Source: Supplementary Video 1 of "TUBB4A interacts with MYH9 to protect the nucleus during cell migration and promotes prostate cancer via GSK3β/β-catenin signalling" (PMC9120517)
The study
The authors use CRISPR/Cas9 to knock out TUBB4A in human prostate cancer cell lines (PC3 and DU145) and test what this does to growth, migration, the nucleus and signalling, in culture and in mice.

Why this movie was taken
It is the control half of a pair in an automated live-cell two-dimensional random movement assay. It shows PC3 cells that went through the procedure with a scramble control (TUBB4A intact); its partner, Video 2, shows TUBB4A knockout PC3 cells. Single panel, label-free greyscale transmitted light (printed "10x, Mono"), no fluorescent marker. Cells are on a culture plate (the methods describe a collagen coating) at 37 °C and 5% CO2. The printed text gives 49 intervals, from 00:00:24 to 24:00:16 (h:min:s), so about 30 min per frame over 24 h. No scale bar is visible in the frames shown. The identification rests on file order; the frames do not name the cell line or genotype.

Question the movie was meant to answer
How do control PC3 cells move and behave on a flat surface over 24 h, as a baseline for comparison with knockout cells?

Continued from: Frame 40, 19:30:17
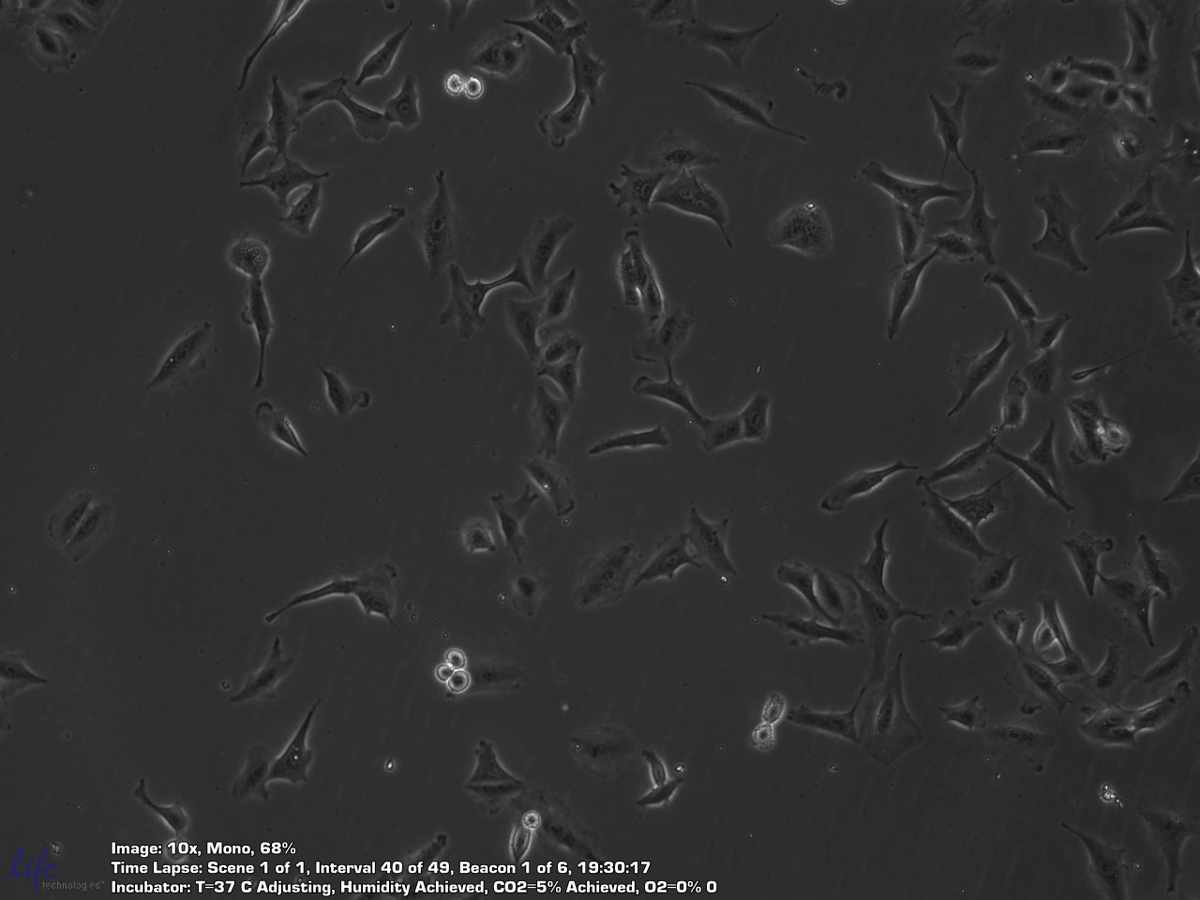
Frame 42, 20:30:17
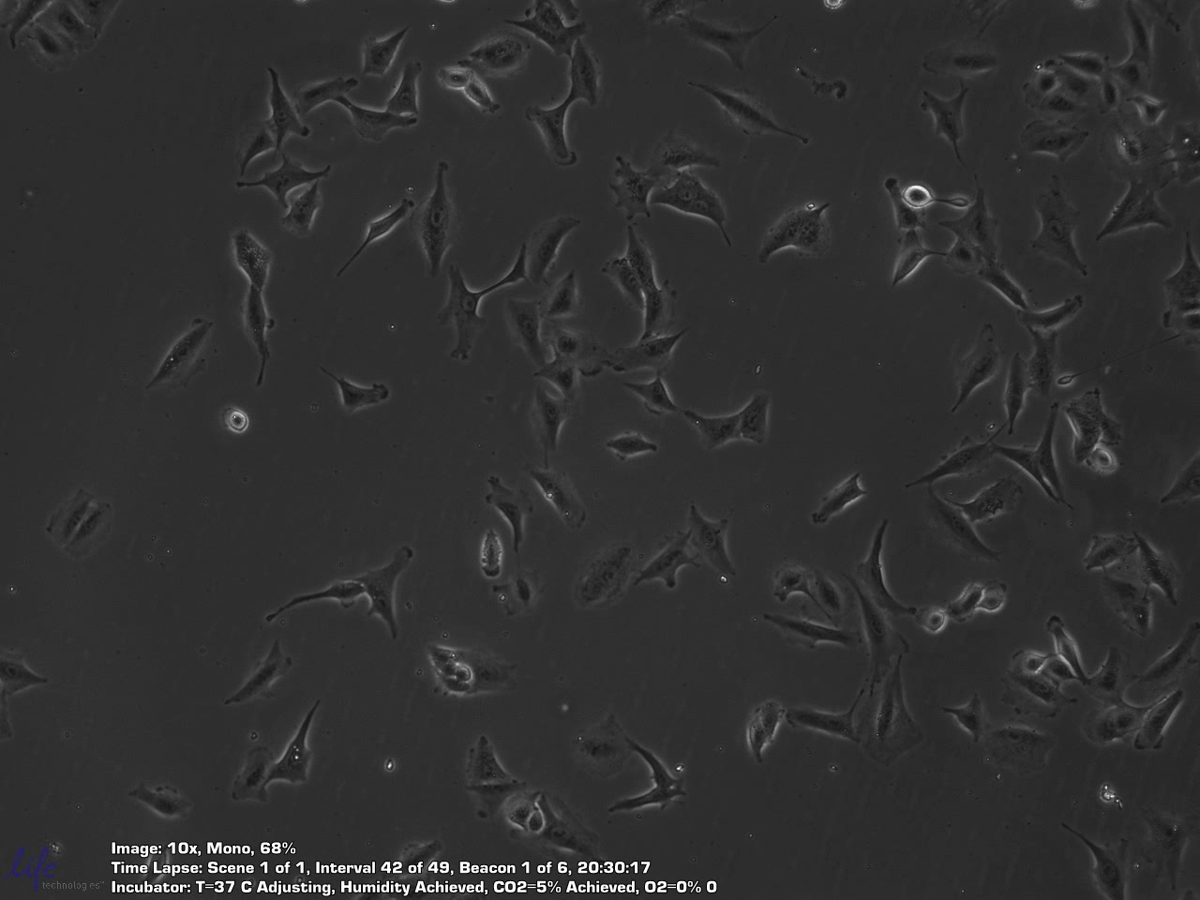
The control cells are mostly turning recent divisions back into spread cells, while a few others round. The top pair still consists of spheres at 20:00 but is two short, flattened bodies by 20:30, so readhesion again takes about an hour once division is visible. Left of centre, the remaining large sphere has also divided by 20:00, leaving three small spheres beside a fourth, already flattening body: two neighbours each made two daughters. All four then flatten into one ragged patch.

The bead left on the flat cells near the bottom by the 10:00 division also spreads at last, flattening between 20:00 and 20:30 beside a cell that has just settled against it. It had stayed a sphere for about ten hours, so this daughter was dormant in adhesion, not dead.

One cell probably enters mitosis: the long-armed cell at the upper right stays spread at 20:00, then becomes a sphere with a bulb-ended thread left beside it, probably a remnant of its arm. The left-hand spindle contracts by 20:00 and is a small sphere at 20:30, mitotic or transiently detached.

The teardrop that had rounded above its spindle neighbour elongates again undivided, so that rounding was transient. Right of centre, an interphase spindle withdraws the tip facing its neighbours and shortens, probably because contractile tension outlasts adhesion there.

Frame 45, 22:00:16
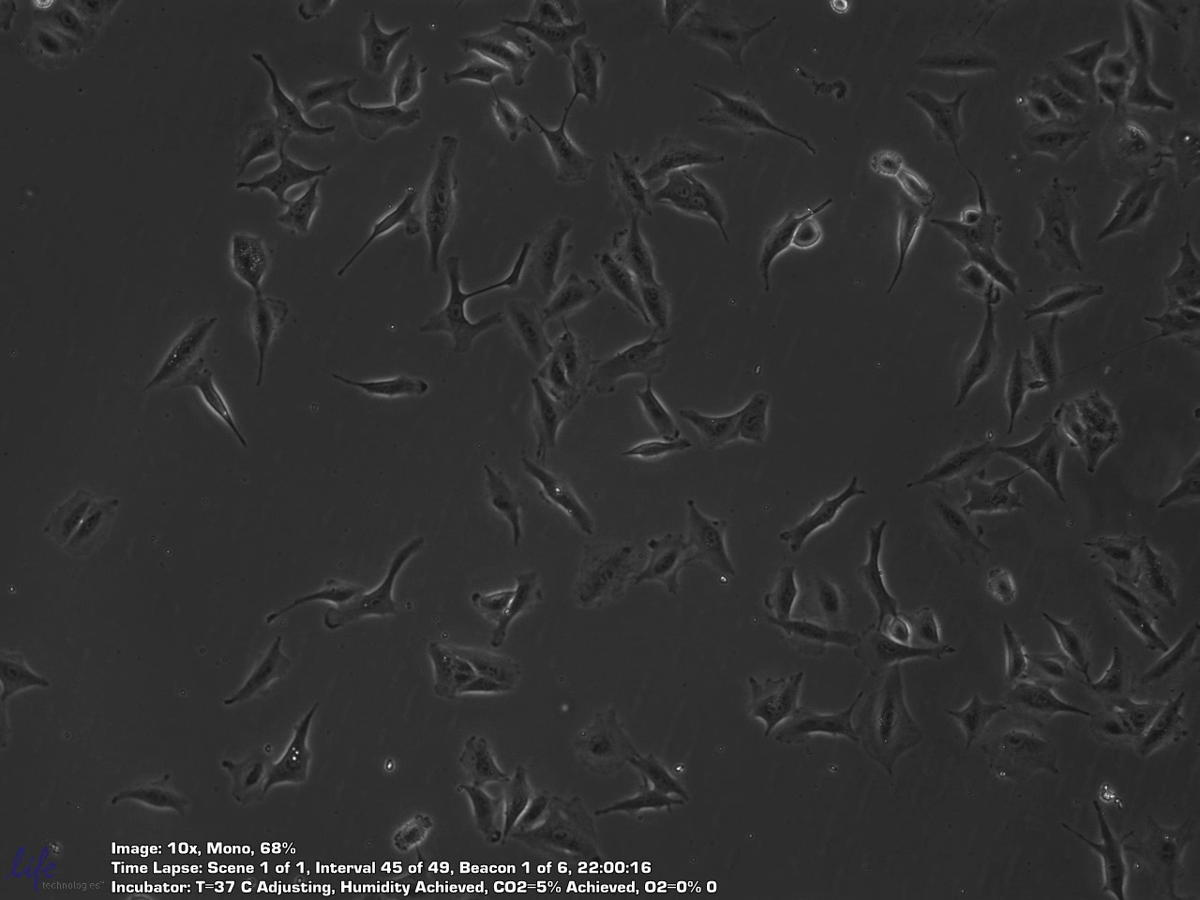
The control cells mainly readhere and rebuild interphase shape, with one clear division. The upper-right sphere is two by 21:00, confirming mitosis; by 21:30 its daughters stretch end to end, roughly along the line of the thread left beside it, which again fits retained adhesions guiding respreading. The left-hand sphere, however, flattens into a single spindle and touches its neighbour without a resolvable split, so its rounding was probably not mitotic.

The earlier top pair separates into two pointed cells by 21:30. Left of centre, the four daughters of the two neighbouring divisions flatten into a tight patch with visible boundaries between them, so all have readhered beside one another without dispersing. In the lower-right chain, the elongated part leaves the round cell between 21:00 and 21:30 and joins adjacent spindles, probably by crawling or recoiling as contact breaks.

The spindle that had shortened right of centre lengthens at both ends, so adhesion loss there was reversible. The upper right-of-centre flat cell now resolves into a spindle with a large sphere beside it, probably overlapping cells of which one rounded; mitosis is unproven.

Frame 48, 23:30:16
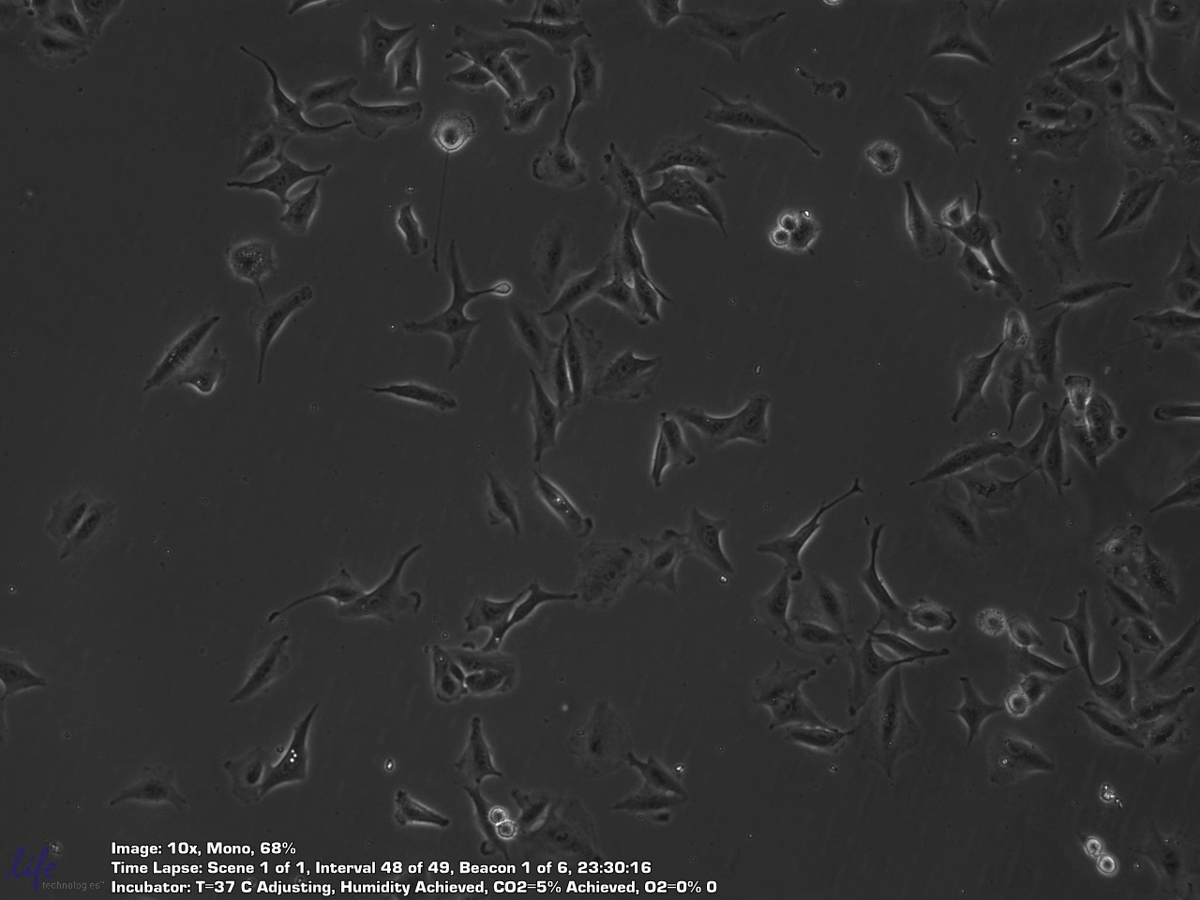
The control cells enter mitosis again near the end of the day. The spread, long-armed cell at the lower right shortens by 22:30, is a sphere at 23:00 and two at 23:30; a cell in the bottom cluster follows the same timing. In the lower-right cluster another sphere has split by 23:00.

The right-of-centre spindle rounds beside its spherical neighbour, giving two large, mother-sized spheres at 22:30. One is pinched into two lobes at 23:00. By 23:30 the other has been replaced by two small spheres, and the first pair has flattened into a larger ragged body. Two apposed cells dividing about half an hour apart therefore fit best, repeating the pattern seen left of centre at 19:30–20:00; tripolar division is not required.

The long upper-left spindle still lies flat at 22:30, then draws its body into its upper end, leaving a long thread along its former length. Its edge keeps a flat, ragged fringe, so rear retraction toward a still-spread front is at least as likely as mitotic entry.

Some interphase cells do travel: a blunt spindle moves its body away while one tip stays anchored and stretches into a tail, probably because rear adhesions outlast front advance. The spindle that rounded at 22:30 below the central group flattens beside its neighbour, another transient detachment.

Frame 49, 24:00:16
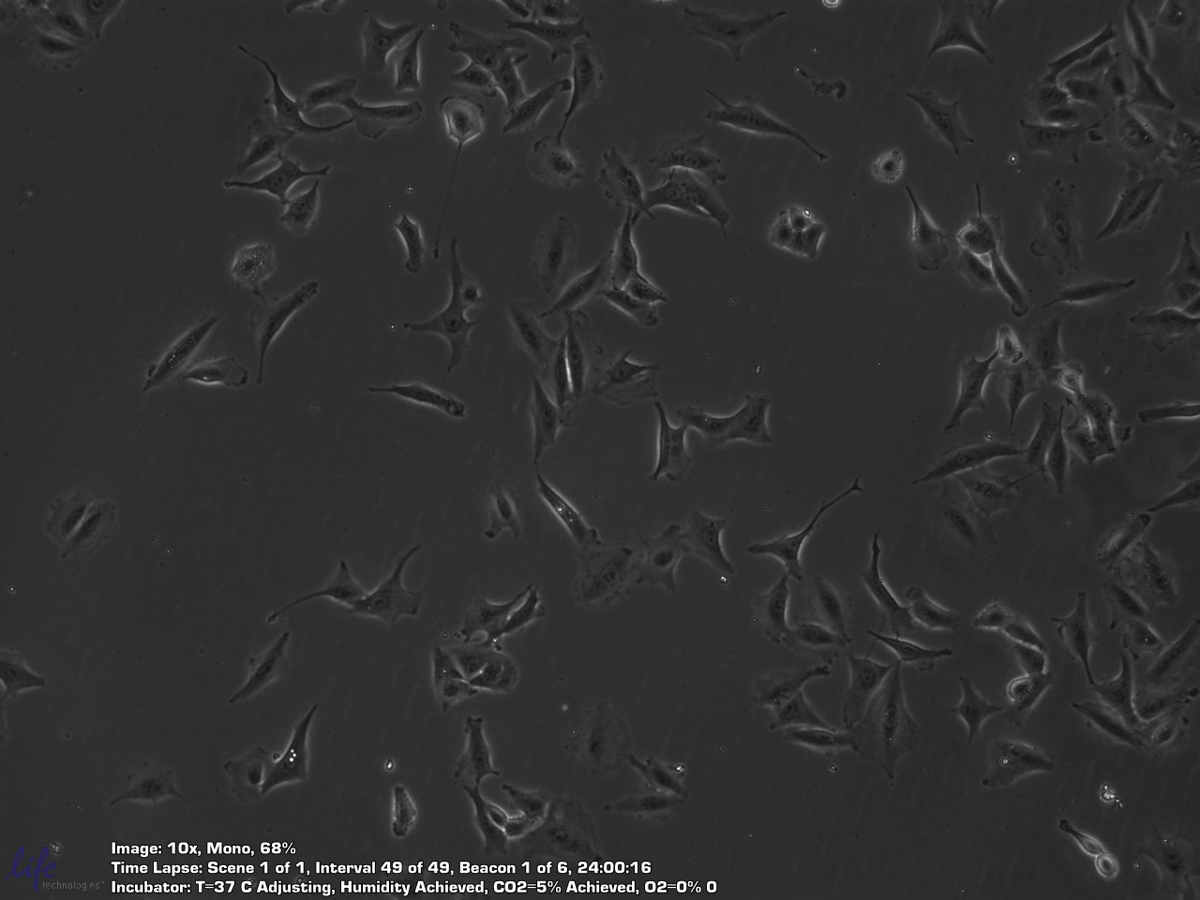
The control cells end the day recovering from division, with no clear new split. The bottom-cluster spheres, a pair at 23:30, are already flattening between their neighbours. In the lower-right pair, one daughter stretches into a long body while its sister stays a bead, so unequal readhesion persists to the end. The two small spheres and ragged body right of centre flatten into one lobed clump with about four dark centres, as expected if two neighbours each produced two daughters, and their reattachment argues against blebbing death.

The upper-left body keeps its thread and gains an angular, spreading rim without dividing, so it was probably retracting its rear rather than entering mitosis. Below it, a branched cell draws its bulb-tipped arm back almost to its body, probably because contraction outlasts a weak adhesion. A flat cell near the bottom shortens into a bright oval, perhaps starting to round.

Most interphase cells stay put. The baseline is therefore limited, variable travel, repeatedly interrupted by rounding, division and respreading, which tracking in the knockout comparison must separate from true crawling.

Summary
These probable control PC3 cells alternate between adherent interphase and mitosis. In interphase they change shape through protrusion and retraction, presumably driven by actin, integrin adhesion and myosin II, with microtubules supporting polarity. Most extend and withdraw processes with little net travel. To divide, they withdraw from the substrate, round up, split and respread. Some passed from spread to two cells within an hour. Divisions were frequent from 01:00 to about 05:30 and recurred in waves, with more around 09:30–10:30, 19:00–20:00 and 23:00–23:30 and a lull around 11:30–13:00. Daughters often flattened within about an hour, but one stayed bead-like for more than four hours and another for about ten (10:00 to 20:30) before spreading. Some cells rounded and respread undivided, so rounding alone does not mark mitosis; interphase rounding after adhesion loss resembles mitotic rounding elsewhere (PMC10165398). Cell-cell contacts formed and broke throughout; a thread joining one pair disappeared by 16:30 and the freed cell shortened, consistent with released tension. By 24:00 the cells are visibly more numerous and clustered, mainly through division, although cells could also enter from outside.

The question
The movie answers partly. Control cells show modest, variable, mostly individual movement, interrupted by division. Among cells that could be followed automatically for three hours, the median net shift was about a tenth of a cell length. This is probably an underestimate for the population, because touching, fast or reshaping cells drop out. One large flat cell near the centre stays beside the same spot from 06:30 to 24:00, while fixed debris shows that the field is stable over that period. Others travel: the bridging cell leaves its trio by 13:00, a spindle crawls about a body length to a cluster by 18:00, and another drags an anchored tail by 23:30. The early shared displacement by 00:30 must be corrected. Without a scale bar, absolute speed is not measured, and with 30-minute gaps short excursions can be missed. Nothing here shows what TUBB4A does; that needs the knockout.

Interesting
First, two sisters born at 03:30 in the upper central cluster share one outline from 05:30 and the resulting cell shows two nuclei through 24:00. Failed cytokinesis is likely, confidence moderate, because long-lasting overlap could mimic it; membrane and histone markers would decide. By contrast, clusters of three bodies at 19:30 and 23:30 are best read as two apposed neighbours dividing about half an hour apart, giving four daughters, so they are not good evidence for tripolar mitosis.

Second, sisters often respread unequally, one flattening while the other stays a bead (06:30, 11:30–16:00, and for about ten hours near the bottom). The asymmetry is clear, its cause is not. Unequal inherited adhesions or lack of substrate access could explain it. Paxillin imaging on micropatterned collagen would test this.

Third, daughters often spread along threads or former processes of the rounded mother (04:00–05:00, 10:30, 21:00–21:30). At 05:30–06:30 two daughters together reached all three tips of a triangular mother. In other cells retraction fibres carry such a memory of interphase shape (PMC7614879). Confidence is moderate for the association, low for cause here. Laser-cutting retraction fibres before anaphase would test it.

